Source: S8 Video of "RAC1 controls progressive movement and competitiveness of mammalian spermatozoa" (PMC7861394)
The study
The authors use computer assisted sperm motility analysis (CASA) to track sperm from mice with or without the t-haplotype, a variant region of chromosome 17, and test what drugs that inhibit the small GTPase RAC1 do to swimming.

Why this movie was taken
It is the control without drug for a test of the RAC1 inhibitor NSC23766. Sperm from the cauda epididymis of a heterozygous (t/+) male were kept 30 min at 37°C in capacitating medium without inhibitor (controls received the same volume of water). Single dark-field view, 4x objective, 100 µm deep chamber at 37°C; 90 frames at 60 Hz, 1.5 s in all. No fluorescent marker. The software draws head tracks: blue (cyan on screen), highly progressive (set as straightness > 50% and average path velocity > 50 µm/s); green, motile but less progressive; red, immotile; yellow, late tracks begun after the first 10 frames and excluded. The whitish track and the blue frame are not explained. No scale bar.

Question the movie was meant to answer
How do sperm from a t/+ male swim after 30 min without the inhibitor?

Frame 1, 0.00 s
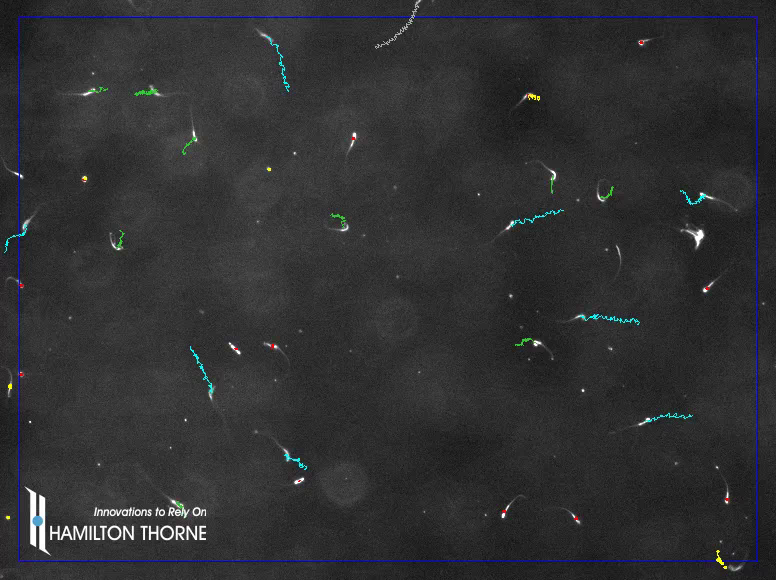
Mature mouse sperm are the system here: each carries a compact head and a long flagellum, in which dynein motors slide microtubules to make the bending waves that push the cell forward. Mitochondria in the midpiece and glycolysis further down the tail supply ATP. In capacitating medium, bicarbonate and calcium raise cAMP and protein kinase A signalling, which normally makes the beat more vigorous.

A t/+ male makes both t and + sperm. In other work, t-encoded factors disturb Rho-family signalling, including RAC1, in all of his sperm, while a t-encoded responder protects mainly the t sperm. RAC1 inhibition tests whether excess activity limits progression; this no-drug sample supplies the baseline.

The population is already mixed. About eight sperm are classed as highly progressive, and their tracks, drawn in advance, run ahead of the heads in long zigzags, as expected when each tail stroke swings the head sideways. A similar number take short or curving paths, several with strongly bent tails, so their beat is probably asymmetric. Roughly ten objects are scored immotile, a few with no visible tail and possibly detached heads. Genotype is not marked, so slow cells cannot be equated with + sperm.

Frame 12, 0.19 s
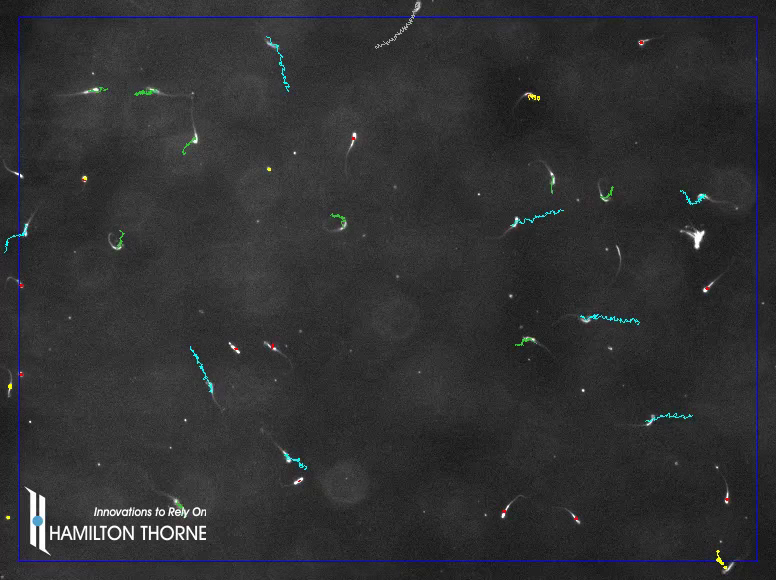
The progressive sperm turn dynein-driven bending into net travel: over 0.19 s their heads swing from side to side across the path, and most advance about half the length of the bright head and midpiece, roughly two head lengths. Each stroke's sideways forces largely cancel, leaving a forward thrust. Heads also brighten and dim within a few hundredths of a second, probably because the flat head rolls or tilts; in other work on mouse sperm, such brightening marks rolling or attempted rolling once per beat (PMC4354980).

Among less progressive cells, several stay hooked while their heads barely advance, which fits a beat biased to one side. The right-hand sperm of the upper-left pair hooks and straightens its neck again and again, about 12 times per second, so it is strongly powered. Another straightens its neck bend and moves forward a little.

Immotile scoring reports head displacement, not loss of dynein activity. One of these sperm, left of centre, arches and straightens around an almost fixed point, perhaps because it is stuck or weakly powered. One head near the lower centre that looked tailless now shows a faint tail, so it is probably not detached. Filaments in the clump also move, suggesting live sperm held together.

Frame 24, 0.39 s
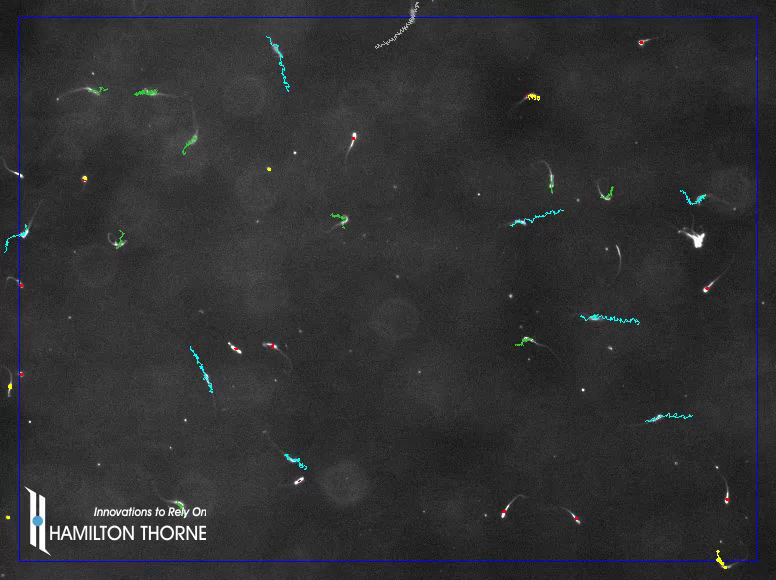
The progressive sperm complete more of their bending cycle, and the cycle shows how thrust builds up. In the sperm nearest the lower right, the head tips one way, reverses by about 0.29 s and returns near its starting angle by 0.39 s. This suggests roughly 5 beats per second in that cell, as dynein activity probably switches between opposite sides of the axoneme. Its neighbours swing across their paths at different phases, so each flagellum sets its own rhythm. Net advance is again about half the length of the head and midpiece.

Some less progressive sperm also beat actively: the hooked one near the centre opens at 0.32–0.35 s, then refolds and turns its head with little forward gain, so force is being made but poorly directed.

One sperm scored immotile, left of centre, keeps rocking its head in place, strengthening the case that it is powered but stuck or weak. Several others keep the same tail curve throughout, consistent with no beating. The clump's tails still shift.

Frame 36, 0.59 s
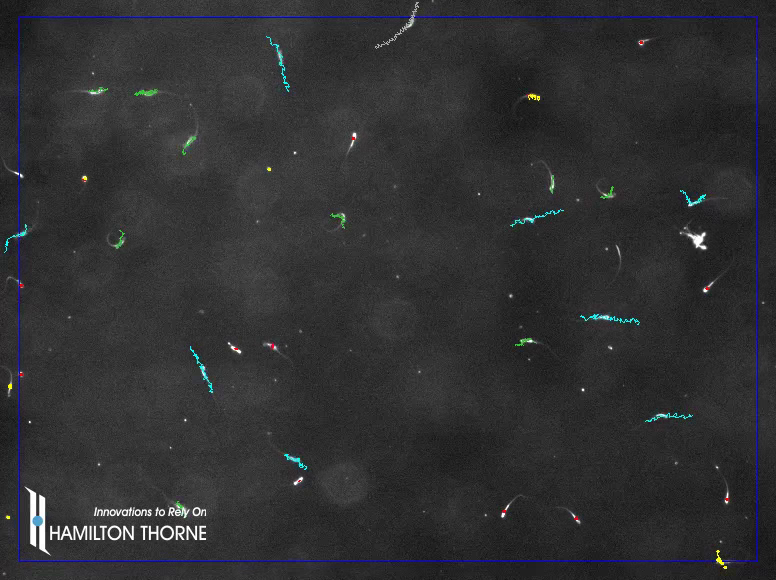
The contrast between straight-swimming and turning sperm sharpens, probably reflecting how evenly bends to the two sides average out. That can come from a symmetric beat or, in other work, from a lopsided beat in a cell that rolls once per beat (PMC4354980). Most progressive sperm gain about half the length of the head and midpiece. The one above the clump, with its tail trailing behind, has now reached the corner of its V-shaped track. Another, at the left edge, bends its course sideways. Both count as highly progressive because straightness need only exceed 50%, so that class includes cells that turn.

The strongly hooked sperm below the upper-left group and the one left of the V-path swimmer keep their tails curved to one side while their heads rotate with little travel. This supports a one-sided beat rather than lack of power. Calcium can produce such asymmetry in other work, but this movie does not measure it.

The rocking immotile sperm arches near 0.42, 0.47 and 0.55 s and straightens between, without leaving its place, while several others keep a fixed curve. The clump changes outline, probably as its cells pull against one another.

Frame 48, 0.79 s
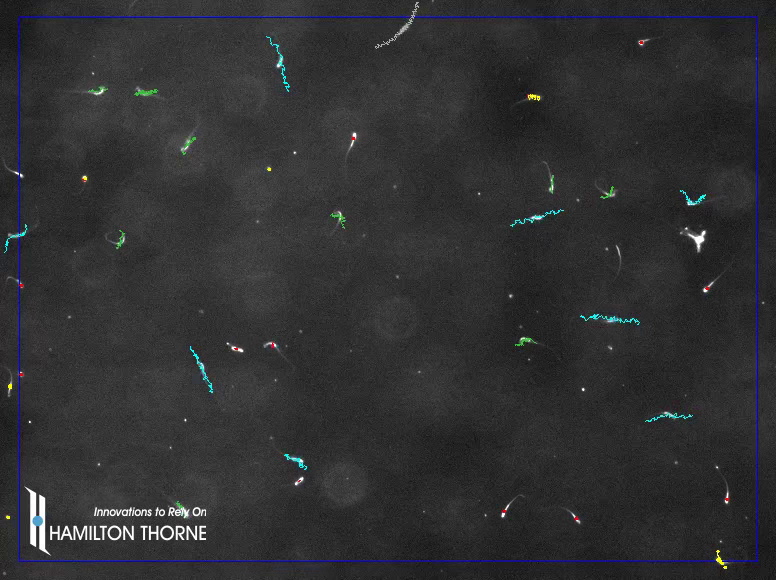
The less progressive sperm are still powered, and some of their bends are not locked. The upper-left sperm with the long curved tail, and the one above the progressive swimmer left of the clump, both loosen their curves with little travel. This suggests that dynein activity still alternates, but favours one side. The sperm looped near the left edge stays curled, so its bias is probably stronger.

The lower-right progressive sperm tips its head the other way at 0.71 s and returns to a similar arch by 0.79 s, supporting the earlier estimate of roughly 5 beats per second. Its straight-swimming neighbours advance about half the length of the head and midpiece, while the V-path swimmer hardly leaves its corner, showing that turning costs it progress.

The rocking sperm scored immotile arches again near 0.61, 0.68 and 0.79 s. At about 12 bends per second this is active beating, not passive drift, although tethering and weakness remain indistinguishable. Its short-looking immotile neighbour trembles and turns by about 12°, so it is probably also powered but held. One arm of the clump swings, probably pushed by live tails, while several isolated immotile sperm keep their shape.

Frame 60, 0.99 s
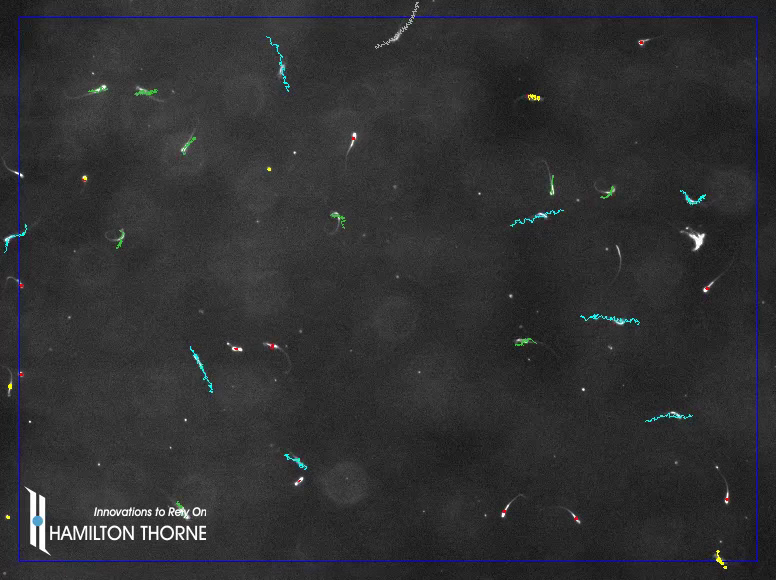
Several less progressive sperm unfold their bends without gaining much ground, so a locked bend is not all that holds them back. The upper-left sperm opens its hook within about 0.03 s and then holds a nearly straight front with its tail trailing, so its front half is doing little stroking. The less progressive sperm right of centre does the opposite: its arched neck flattens briefly and re-arches about 20 times per second, close to the limit of what 60 frames per second can follow. Its fast, small strokes still carry it little. The sperm looped near the left edge stays curled, which still fits a stronger one-sided bias.

The rocking sperm scored immotile arches near 0.89 and 0.96 s before ending extended, with its head in place, again about twice as fast as the lower-right progressive sperm. The earlier rate should not be extended to other cells.

Straight progressive sperm again gain about half the length of the head and midpiece. The V-path swimmer remains at its turn, but its head swings round to point along the second arm. The clump's lower arm folds sideways, and several isolated immotile sperm keep their curves.

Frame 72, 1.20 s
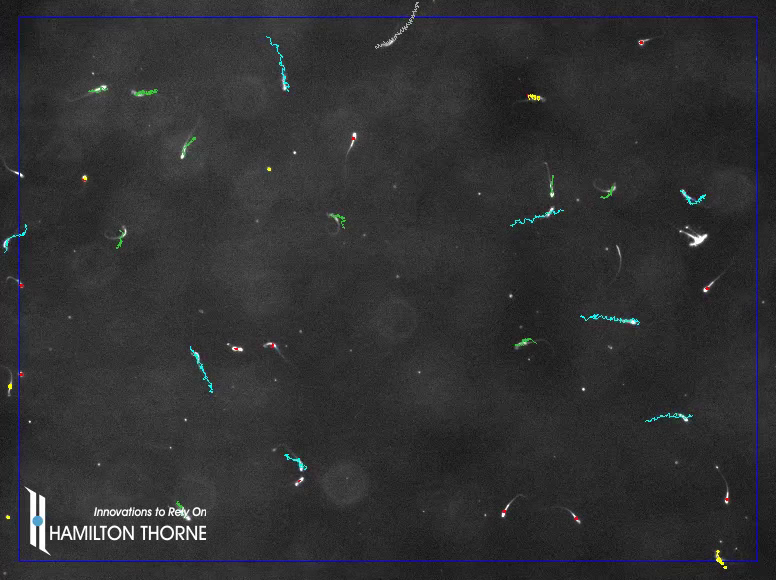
The progressive sperm beat at different rates, so dynein switching is probably paced within each cell. The lower-right swimmer tips its head down at 1.03 s, up at 1.10 s and down again at 1.20 s, about 6 cycles per second and close to the earlier estimate. The progressive sperm left of the clump repeats its head-up posture in about 0.14 s, nearer 7 per second, and the one between them has been swinging at about 10 per second. The first two gain about the same, just over half the length of the head and midpiece, and the third rather more, so rate and travel are only loosely tied.

A sperm that swam in across the upper edge now gains most, nearly a whole head and midpiece in 0.2 s.

The V-path swimmer has left its corner and now moves along the second arm. Its turn was therefore temporary: its bending bias may have eased, or the cell may have rolled over, which abruptly redirects mouse sperm in other work (PMC4354980). The left-edge progressive sperm also turns again, back toward its first heading.

Among less progressive sperm, one with a nearly straight front edges forward, while the sperm looped near the left edge swings its head and stays curled. The rocking sperm scored immotile keeps bending its neck in place. The clump's arms splay while several isolated immotile sperm keep their curves.

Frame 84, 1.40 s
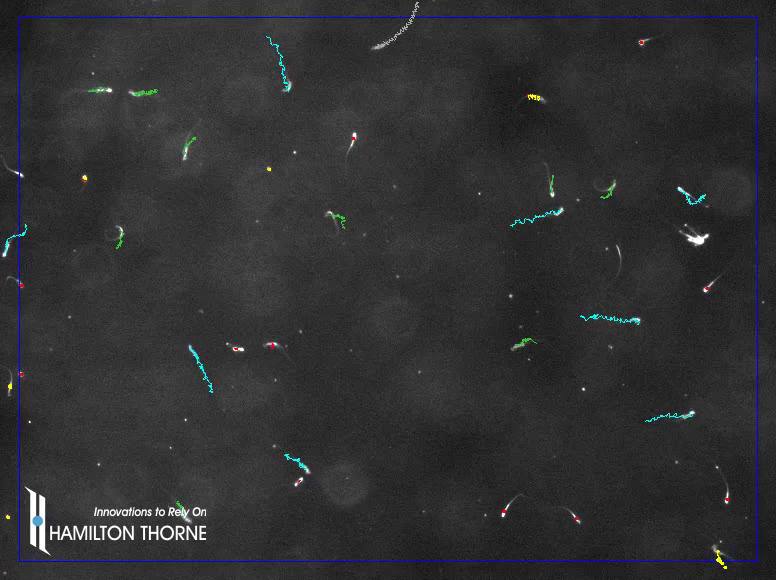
Fast beating does not by itself make these sperm progress. Two of the less progressive sperm at upper left repeatedly hook and straighten their necks; the lower one hooks at about 1.26, 1.32 and 1.38 s, roughly 15 cycles per second, yet hardly moves. That is quicker than the progressive cells timed earlier, so its dynein is powered and switching, and the waveform probably limits its thrust. The left-hand sperm of the pair above shows another way to lag: it bends just once, at about 1.27 s, and relaxes slowly. The looped sperm near the left edge keeps its curl, and the rocking sperm scored immotile still rocks in place.

Most straight progressive sperm near the ends of their tracks, having covered three to four lengths of the head and midpiece in 1.4 s. In other work that part of a mouse sperm measures about 29 µm (PMC4277342), so they swim at very roughly 70–90 µm/s. The V-path swimmer completes its second arm.

Without drug, the baseline is therefore a mixture of straight, turning, poorly directed and immotile sperm. This movie alone cannot assign those differences to RAC1 activity or to t versus + genotype.

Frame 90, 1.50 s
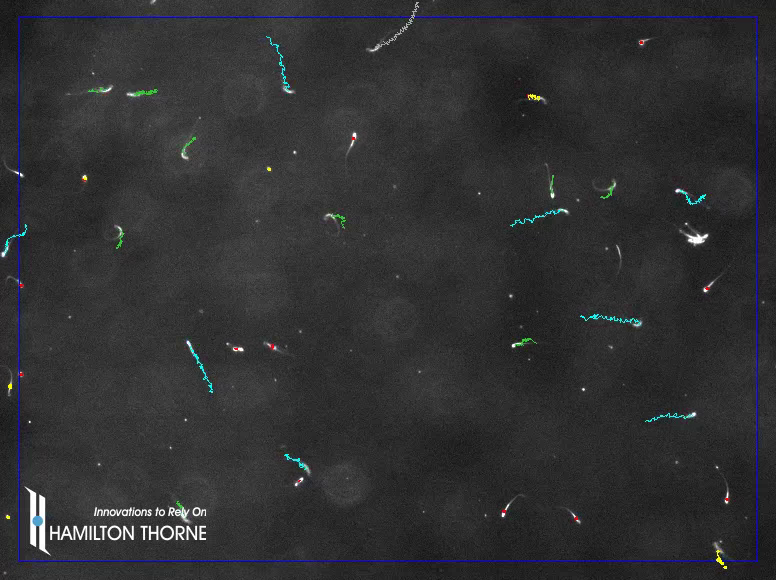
Fast, repeated dynein switching continues in progressive, less progressive and even immotile-scored sperm, so rate alone does not separate progressive from stalled cells. The lower of the upper-left hooking sperm, already slow to advance, hooks at 1.43 s, has straightened by 1.45 s and hooks again by 1.48 s; the right-hand sperm of the pair above it hooks at 1.42 and 1.47 s. These cycles last about 0.05–0.06 s, or roughly 15 to 20 per second, though only three or four frames sample each one. The slower swings of the lower-right progressive sperm, about 5 to 6 per second, were followed smoothly over about ten frames each, so they are not undersampled.

A progressive sperm at lower left straightens and re-bends at a similarly fast pace, edging forward. The rocking sperm scored immotile arches again near 1.46 s without travelling, supporting a powered but tethered or ineffective beat. Waveform and anchoring therefore remain better explanations for poor progress than lost dynein activity, except perhaps in the isolated sperm that stay still.

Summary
In each sperm, dynein slides axonemal microtubules to bend the flagellum, and how evenly the bends average out probably sets how far the cell travels. At 0.00 s the population was already mixed: eight sperm classed as highly progressive, nine less progressive and eleven immotile. Over the run the five straight swimmers covered three to four lengths of the head and midpiece, approaching one whole sperm length, or very roughly 70–90 µm/s if those parts measure 29 µm as in other mice (PMC4277342). A sperm that swam in across the upper edge was faster still. One highly progressive sperm turned at about 0.59–0.99 s and then followed a second arm; another, at the left edge, turned twice. Three strongly curved sperm turned their heads through wide arcs with little net travel. Two upper-left sperm hooked their necks about 12–17 times per second, yet over 1.5 s gained less than half as much ground as the straight swimmers, whose heads swung about 5–10 times per second in the three timed. One sperm scored immotile beat about 12 times per second in place and its neighbour trembled and slowly turned; most others held one shape throughout.

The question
After 30 min without inhibitor, sperm from this t/+ male swim in a wide range of ways: straight, turning, curling, beating with little gain, or immotile. The movie answers this clearly as a description of one field. The tracks, drawn in advance, show the classes at 0.00 s, and the heads at 0.39, 0.79, 1.20 and 1.50 s confirm the travel. It answers only partly for the male as a whole, because one 1.5 s field holds few cells and some tracks are excluded. The whitish track belongs to the fast sperm that swam in from outside the frame; whether it was counted is unknown. The movie cannot show what RAC1 does, or whether progressive cells carry t; that needs the treated sample, wild-type males and genotyped sperm.

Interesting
1. Three curved sperm (near the left edge, upper centre and right of centre) all turn counterclockwise in this view, the V-path swimmer turns clockwise, and the left-edge swimmer turns one way and then the other. In other work, which cheek of the mouse sperm head faces the viewer set the turning direction in more than 50 cells, and an occasional roll reversed it (PMC4354980). Rolling could therefore explain these turns without any change of beat. Low confidence, because cheeks cannot be seen here. Test: score head side and turning direction at higher magnification.

2. Some poorly progressive sperm beat 12–20 times per second, suggesting waveform or anchoring rather than power limits them, though one upper-left sperm bends only slowly. Moderate confidence, because only three or four frames sample the fastest cycles. Test: film at 200 Hz or more and trace flagellar curvature.

3. Immotile scoring mixes states: two neighbouring sperm left of centre beat or tremble in place, while others hold fixed curves through 1.50 s. The former may be tethered; the latter could be dead, ATP-depleted or stuck. High confidence in the difference, low in the causes. Test: viability dye, non-stick chambers, and ATP reactivation after demembranation.

